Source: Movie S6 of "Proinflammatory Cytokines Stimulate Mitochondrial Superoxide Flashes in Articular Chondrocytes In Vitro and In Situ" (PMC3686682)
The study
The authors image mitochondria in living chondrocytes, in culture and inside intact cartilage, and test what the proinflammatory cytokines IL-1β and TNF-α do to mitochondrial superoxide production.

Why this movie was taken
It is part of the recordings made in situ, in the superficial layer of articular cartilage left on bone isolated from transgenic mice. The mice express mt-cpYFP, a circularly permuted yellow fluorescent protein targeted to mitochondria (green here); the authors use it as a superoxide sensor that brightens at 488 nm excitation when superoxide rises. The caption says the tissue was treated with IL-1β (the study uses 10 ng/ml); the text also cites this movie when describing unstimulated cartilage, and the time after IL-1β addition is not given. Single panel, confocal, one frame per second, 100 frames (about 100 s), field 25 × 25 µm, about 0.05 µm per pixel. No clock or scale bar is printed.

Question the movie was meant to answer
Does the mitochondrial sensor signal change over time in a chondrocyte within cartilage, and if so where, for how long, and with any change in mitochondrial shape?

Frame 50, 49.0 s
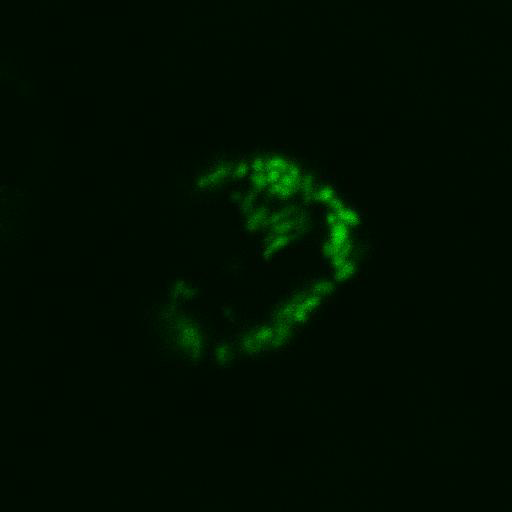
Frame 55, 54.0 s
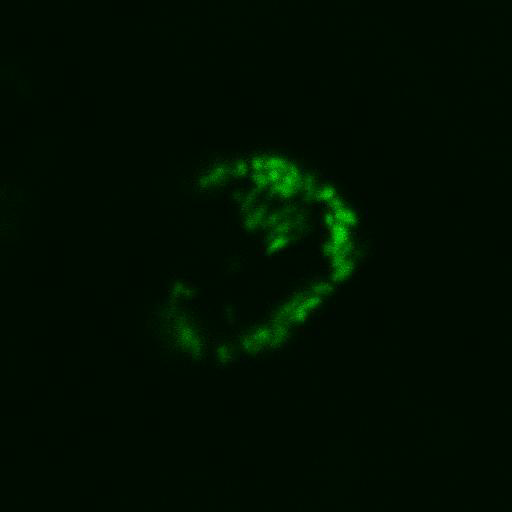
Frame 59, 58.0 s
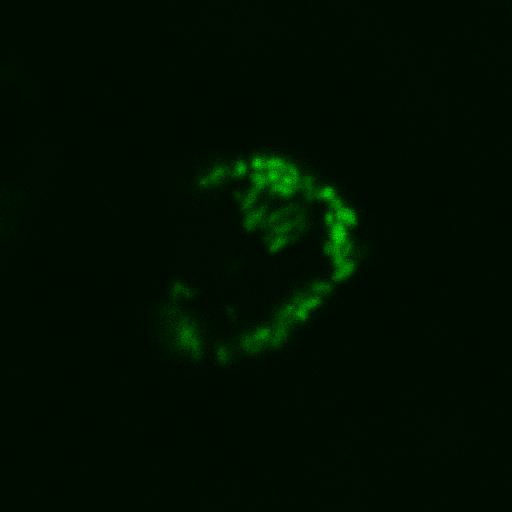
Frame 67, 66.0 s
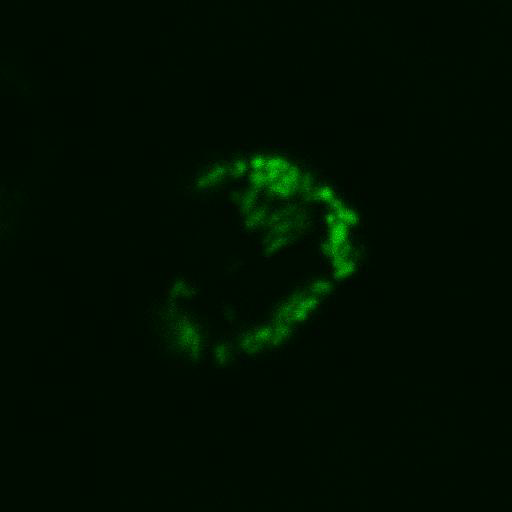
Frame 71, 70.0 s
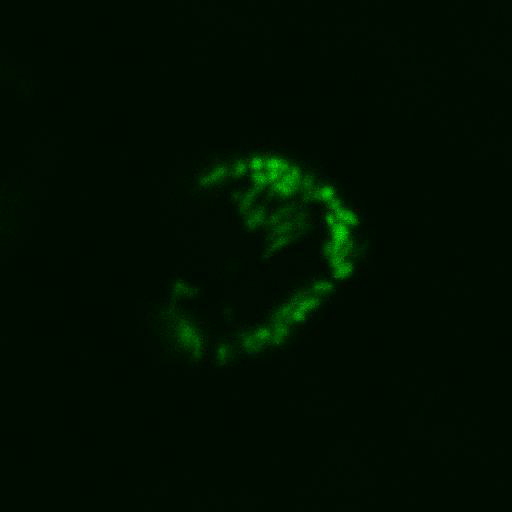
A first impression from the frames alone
Shape and sensor signal follow different time courses in one flashing mitochondrion. Seen: the rod brightens from 45-46 s to nearly three times rest. Its tip draws back only from about 48 s, so retraction starts after the rise. The rod is most compact at about 58 s, when the signal is already falling, and stays compact until about 65 s, by when the signal is close to that of its neighbours. It is thin and tapered again by 70-76 s. A shortening of about 0.4 µm cannot concentrate the probe threefold. Known: in neurons, redox transients go along with shortening and re-elongation (PMC4802380). Inference: a slower process, such as ion and water flux or re-tensioning along the cytoskeleton, may outlast the superoxide or pH change. A slow tilt could mimic the lag.

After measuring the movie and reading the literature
One mitochondrion's shape recovers slower than its flash
In one mitochondrion in living cartilage, a thin tip pulled in during a flash of the sensor and returned about ten seconds later than the signal did; one larger flash in a cultured cell suggests the same order, but most other flashes could not be timed.

What could not be tested comes first: one plane, one event, no inert marker, no volume or potential reading. Tilt is not excluded and the mechanism is untested.

The source authors already report that flashing chondrocyte mitochondria swell in a way that looks like contraction, with loss of membrane potential. The question is whether shape keeps the same time as the sensor.

In Movie S6 one thin, hooked rod flashes at 45-46 s. I followed its free end along the rod's path after drift correction. For 45 s the end holds still to within 0.03 um. The signal reaches half its rise at 48.7 s and peaks at 52 s. At fixed threshold the tip brightens in place, then withdraws from 48 s, is half in at 52.8 s and shortest at 58 s, by about 0.4 um. The signal is half gone at 57.5-59 s; the tip is half way back only at about 70 s and fully back near 80 s (pictures). The recovery lag, 10-12 s, holds at every threshold. The onset lag is 1-4 s by method.

A fixed rod given the same gain appears longer, not shorter, at fixed threshold. Shortening does not make the flash, since flux rises 1.6-fold and starts first. Against my reading, the rim and one neighbour dimmed by 9-12% at 58-62 s and the rod's flux dipped afterwards, so some focus change may be mixed in; but the rim stayed dim after the tip returned and another rod did not dim. No lateral swelling could be shown.

Of nine flashes I examined, two show a lag: this one and the network flash in Movie S3. There, filaments light while smooth, beads form over 1-3 s, and beads and dim necks remain when total signal is back. I did not run a motion control on it, and its necks had not recovered when the clip ended. Seven flashes in S2 and S4 gave no clean lag, and three no clear shape change; resolution is poor there.

The paper does not plot shape against time; Fig 4B snapshots of another cell show full length on the upstroke and shortest just after the peak, but a recovery roughly in step with the signal. The nearest study opened plotted swelling beside the sensor in fused networks (PMC5020656), and its curves, which I could not see, may show a delay. A paper titled as putting contraction first was unavailable.

I conclude that a delayed, reversible change of shape is probable in this mitochondrion (about 0.7). It is a new timing detail of a known phenomenon. Water, ions or tension as the slow step remain guesses, to be tested by fast z-stacks with an inert matrix marker.

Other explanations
1. Tilt or focus shift of the rod. For: single plane; the rim and upper neighbour dimmed by 9-12% at 58-62 s, and strip flux dipped at 63-70 s. Against: rim stayed dim after the tip returned, the left rod did not dim, the tip withdrew and returned along the same line, and it started seconds after the flash. Not excluded; about 0.2.
2. Brightness-dependent edge. For: relative thresholds can fake 0.15 um, and late dimming moves the fixed-threshold tip. Against: flash gain pushes the fixed-threshold edge outward, and the body was not below rest at 58-70 s. About 0.03 for the recovery lag; it could account for part of the onset lag.
3. Chance tip movement by motors or cytoskeleton. For: n = 1 here; base rate not measured in S1. Against: SD 0.02-0.03 um for 45 s, then 0.4 um starting within seconds of the flash. About 0.07.
4. Flash produced by concentrating the probe through shortening. Against: signal rises first at fixed threshold and integrated flux rises 1.6x; the paper's 405 nm signal is flat in other flashes. Rejected.
5. Sensor kinetics: cpYFP may read pH (PMC3981180), so the signal may be shorter than the underlying disturbance. This changes the meaning of the lag, not its measurement. Undecided.

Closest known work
Nearest opened: PMC5020656, mt-cpYFP flashes in Drp1-depleted cells with reversible local swelling; its Fig 6C,D plots swelling and sensor time courses together. Same: reversible reshaping with a flash, both timed. Differs: hyperfused cultured cells, an index made by thresholding brightness, and no lag in the text read. I read the legend but could not see the curves, so the lag may already be there. Left as possibly new: a brightness-controlled tip-position delay for one mitochondrion in cartilage.
PMC3686682 (source, opened): same phenomenon, no shape timing found.
PMC4802380 (opened): neuronal mitochondria shorten and re-elongate with redox and pH events; glutathione recovers in about 200 s, pH faster. No shape-versus-signal delay in the passages read.
PMC3981180 (opened): pH flashes mirror depolarisation; in 4% depolarisation outlasts the flash by seconds. No shape timing in the passages read.
PMC5331265 (opened): pH nature of flashes; no flash-linked shape timing in the passages read.
PMC13627768 (not opened, seen): review of mitochondrial pearling.
Not available: PMC4002095, Lee and Yoon 2014, whose title says transient contraction induces depolarisation, and PMC3296039. Either may contain this timing.

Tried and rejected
Length and width by moments in S2, S3 and S4: in S3 segment length depends on which filaments exceed threshold; S4 mitochondria are near resolution (0.12 um pixels). Results there, for and against: S4 (388,138) shortens at the flash and lengthens over the next 10 s or so; (270,58) and (226,96) become slightly rounder with the flash; (134,192) shortens and does not clearly recover; (332,82), (338,298) and S2 (184,114) show no clear change. None gives a clean lag. Relative-threshold tip position alone rejected, as it can fake 0.15 um. Maximum-minus-median flash detector found mainly bleaching and motion in S2 and S4; replaced by blurred local traces. Transverse width gave no convincing swelling. A check opened an unrelated paper by a wrong id; not used.

